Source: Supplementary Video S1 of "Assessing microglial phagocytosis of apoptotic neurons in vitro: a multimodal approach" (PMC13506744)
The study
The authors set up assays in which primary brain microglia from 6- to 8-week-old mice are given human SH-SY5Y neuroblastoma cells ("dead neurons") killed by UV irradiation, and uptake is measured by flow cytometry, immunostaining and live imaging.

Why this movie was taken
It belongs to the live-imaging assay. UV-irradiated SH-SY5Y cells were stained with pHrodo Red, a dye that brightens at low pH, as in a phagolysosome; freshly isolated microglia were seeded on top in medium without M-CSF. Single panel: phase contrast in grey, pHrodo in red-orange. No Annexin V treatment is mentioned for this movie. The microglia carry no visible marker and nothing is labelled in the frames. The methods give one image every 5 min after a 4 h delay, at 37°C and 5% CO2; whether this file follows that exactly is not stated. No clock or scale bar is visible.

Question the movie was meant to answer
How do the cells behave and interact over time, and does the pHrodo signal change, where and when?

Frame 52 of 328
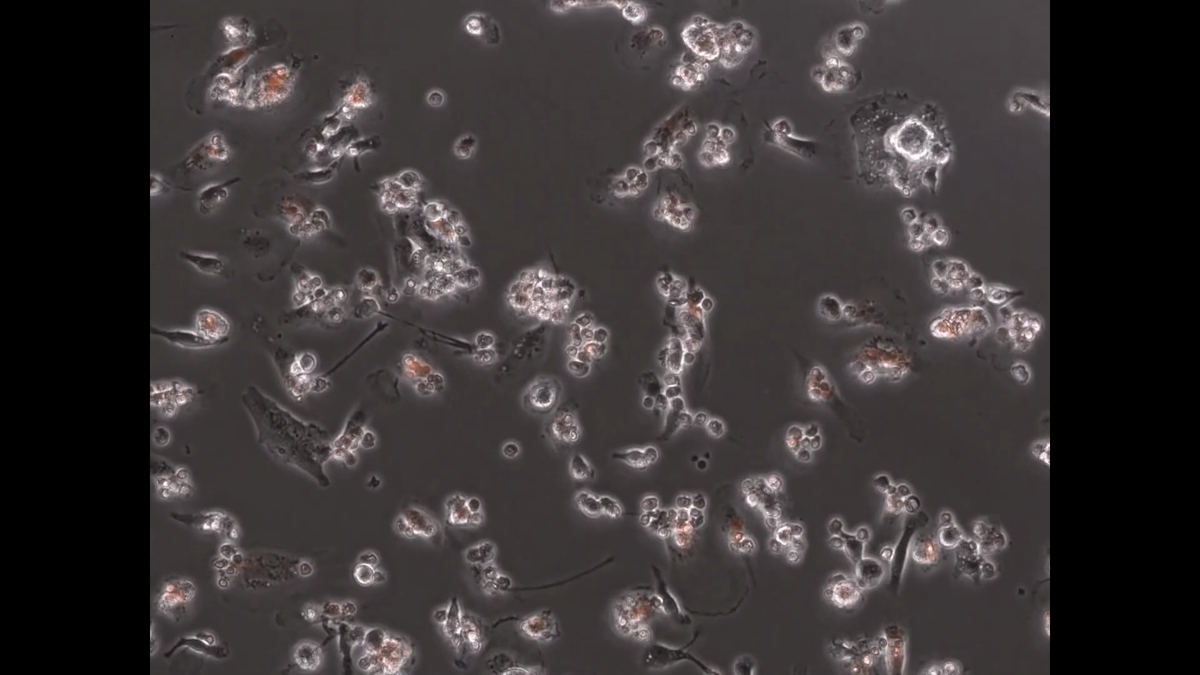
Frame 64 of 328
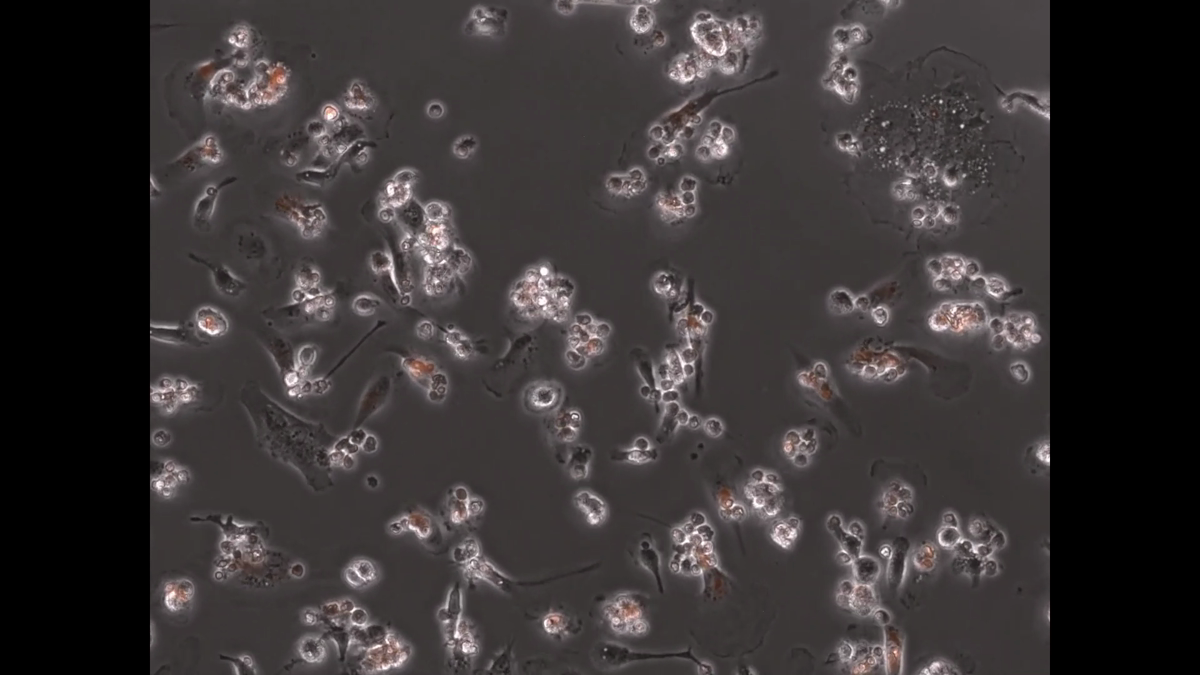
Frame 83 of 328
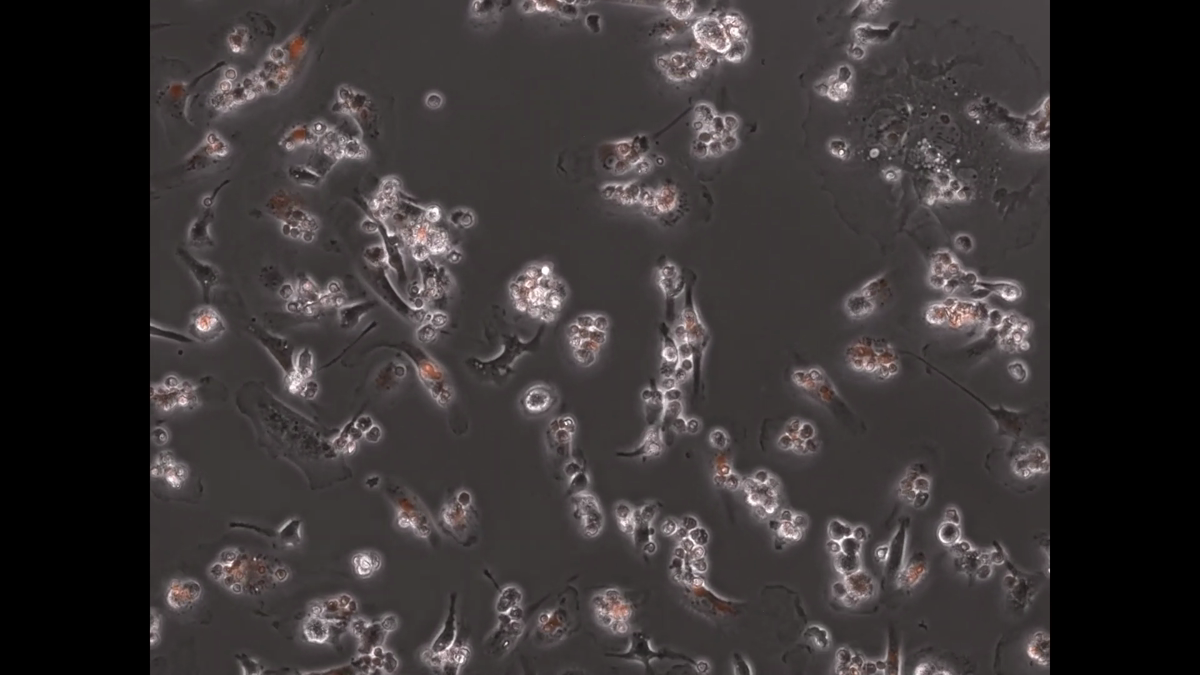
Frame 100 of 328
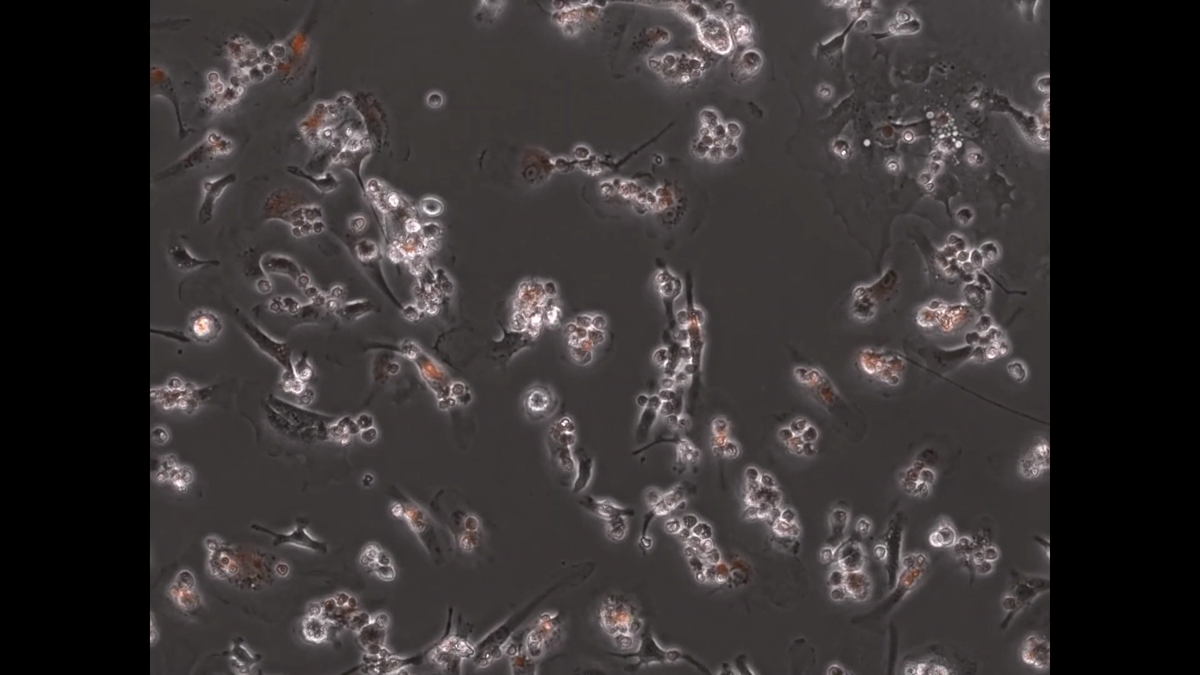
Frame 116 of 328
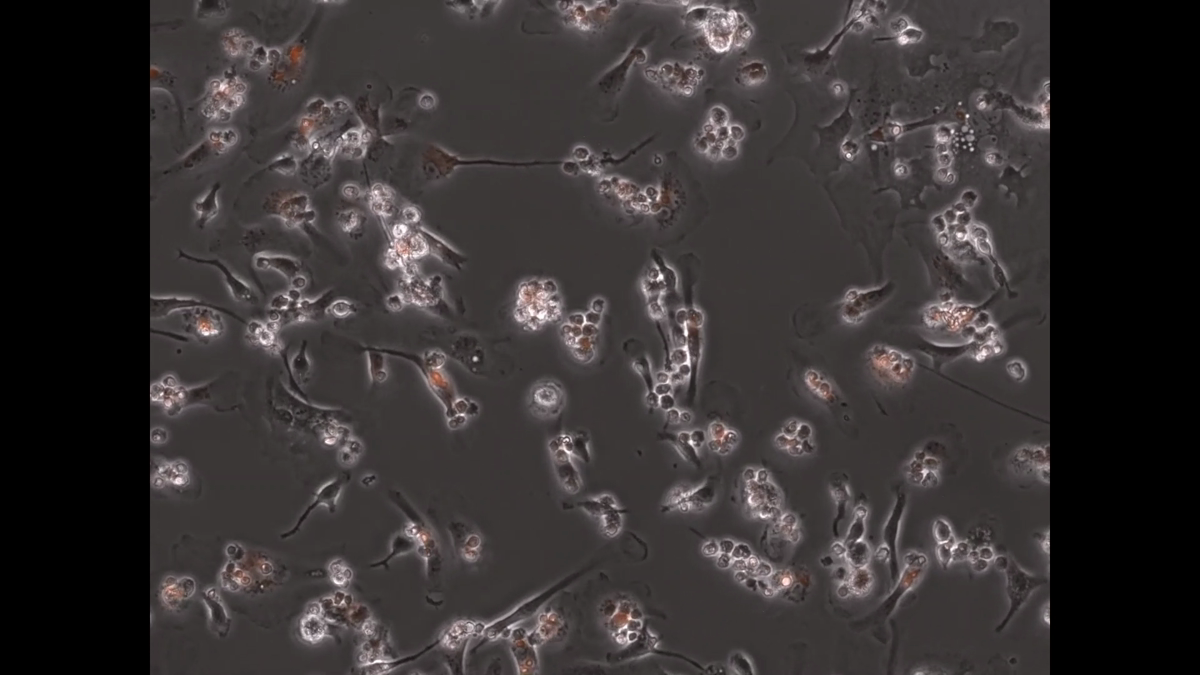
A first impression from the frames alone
A corpse-sized pHrodo-bright body leaves one group and joins another without dimming. The notes record the body separating in one step between frames 62 and 63 while the source cluster's peak signal halves. It then slides along neighbouring cells, joins a compact group by about frame 73, and stays bright to about frame 116. pHrodo should fade if cargo were released into neutral medium, so the body is probably still in an acidic compartment. A small phagocyte detaching, a phagosome-bearing cell fragment, or self-acidifying prey would all fit. Transfer of acidified cargo between cells would be unusual.

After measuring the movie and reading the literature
Microglia reels in an already-acidic dead cell
In one event, a bright, acid-marked body the size of a dead cell left one clump of microglia and dead cells and moved about four body widths to a flat neighbouring microglia while staying bright, but that neighbour was already tied to the clump by a thin process, so the movie cannot say which cell had made it acidic.

When microglia eat dead cells, pHrodo on the prey brightens as its surroundings acidify. The first reader noticed a bright body leaving one clump and joining another without dimming. That is real, as a single event. Between frames 62 and 63 a round, corpse-sized body separates from a clump at the upper left and by frame 73 has moved 66 px, slowing as it arrives. The clump's red signal was about 14,000 units before; afterwards body and clump hold about 7,700 and 6,300, so signal was divided rather than lost or created. Its peak dips briefly at frames 63 and 71 but recovers, and fades only over hundreds of frames. Of 93 lasting red tracks it moves furthest in five frames. Drift and field-wide changes do not explain it.

What the first reading missed is the history. Around frames 20 to 26 a flat, ruffled microglia spreads out of the same clump and stays joined to it by a thin process for roughly 36 frames, about three hours at 5 min per frame. The clump's pHrodo rises while this cell is attached. The bright body creeps to the mouth of the process and runs down its axis. On reaching the flat cell it loses its phase-bright look, and later the red sits in an elongated, crawling cell. The cargo did not cross a gap between strangers.

Who made it acidic is untested. The simplest account, which I put at about 42%, is that the flat cell enclosed the corpse at the far end of its process and reeled it in. Zebrafish microglia do this. Three results count against it: two earlier bodies on the same tether stayed dim, at most 10.7 against about 50; this body turned phase-dark only on arrival, as if engulfed there; and a red phagocyte stayed behind at the source. So a real handover remains possible, at about 20%: pHrodo particles pass from neutrophils to macrophages while staying bright, and microglia share protein aggregates. A self-acidified corpse pulled across is also open, since only two untouched bodies were followed, both staying below bright levels. A small rounded phagocyte moving home is less likely, given the round shape, the straight path and ruffles already at the destination.

The parts of the source paper that I read, and Supplementary Figure 7, give population pHrodo and three stills, not this event. The other two movies lack pHrodo. This is one well-measured event of a probably known kind; two-colour microglia with a membrane marker would decide.

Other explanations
1. True handover of an acidified corpse or phagosome from a donor to the recipient microglia, about 23%. For: half the source signal leaves in one step, a red ruffled phagocyte remains at the source, earlier cargo on the same tether stayed dim, and the halo is lost on arrival. Against: no ownership marker; the recipient was in contact from the time signal rose.
2. An externally held corpse with its own acidic interior is pulled over and engulfed on arrival, about 18%. For: smooth, round, phase-bright until arrival. Against: two of two isolated bodies sampled did not reach pHrodo-bright levels (peaks at most 3.3 and 8.6). The neuron-only well that would test this is not among the movies, so the rival is weakly disfavoured, not excluded.
3. A small rounded pHrodo-filled phagocyte or cell fragment leaves and respreads, about 16%. For: red phagocytes do leave clusters (frames 64-71), and halo loss also fits respreading. Against: corpse-like size and shape, no process during transit, straight slowing path along an existing tether, ruffles at the destination already present. No nuclear label, so untested.
4. Tracking error, drift, focus or display change, about 1%: mass balance and continuity speak against it.

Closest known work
PMC9674339 (opened, passages), nearest to the best explanation: zebrafish microglia form phagosomes at tips of branches about 20 um long and carry them to the cell body. Differs: in vivo, membrane label, no pHrodo brightness followed in the passages read, no donor clump. What is left as new is small: one pHrodo-bright case in mouse culture.
PMC6746390 (opened, passages), nearest to the novel reading: tethered neutrophil-to-macrophage phagosome transfer, including 164 pHrodo-zymosan shuttles in vitro that were fluorescent in donor and recipient. Differs: fungal-type cargo, neutrophil donor, labelled cells. Left as new, if true: a whole apoptotic corpse, microglia to microglia.
PMC8527836 (opened, passages): microglia pass alpha-synuclein through tunnelling nanotubes; protein aggregates, not corpses.
PMC4553390 (opened, passages): other microglia inspect but do not interfere with one clearing a neuron.
PMC4786427 (search entry only, not opened): trogocytosis-associated bacterial transfer between macrophages.

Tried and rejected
Drift and splice check: clean. Two unrelated bodies: very unlikely by mass balance. Field-wide pHrodo change: none. Search for further transfers: 0 of 4 fast events inspected. Free-body control: automatic segmentation found only 1-4 per frame, and only two were followed; too weak to exclude self-acidification. Video_2 tracker: too few tracks, not used as a negative. Dropped: the argument that earlier bodies on the tether support acidification at its tip; they stayed dim and count against it.

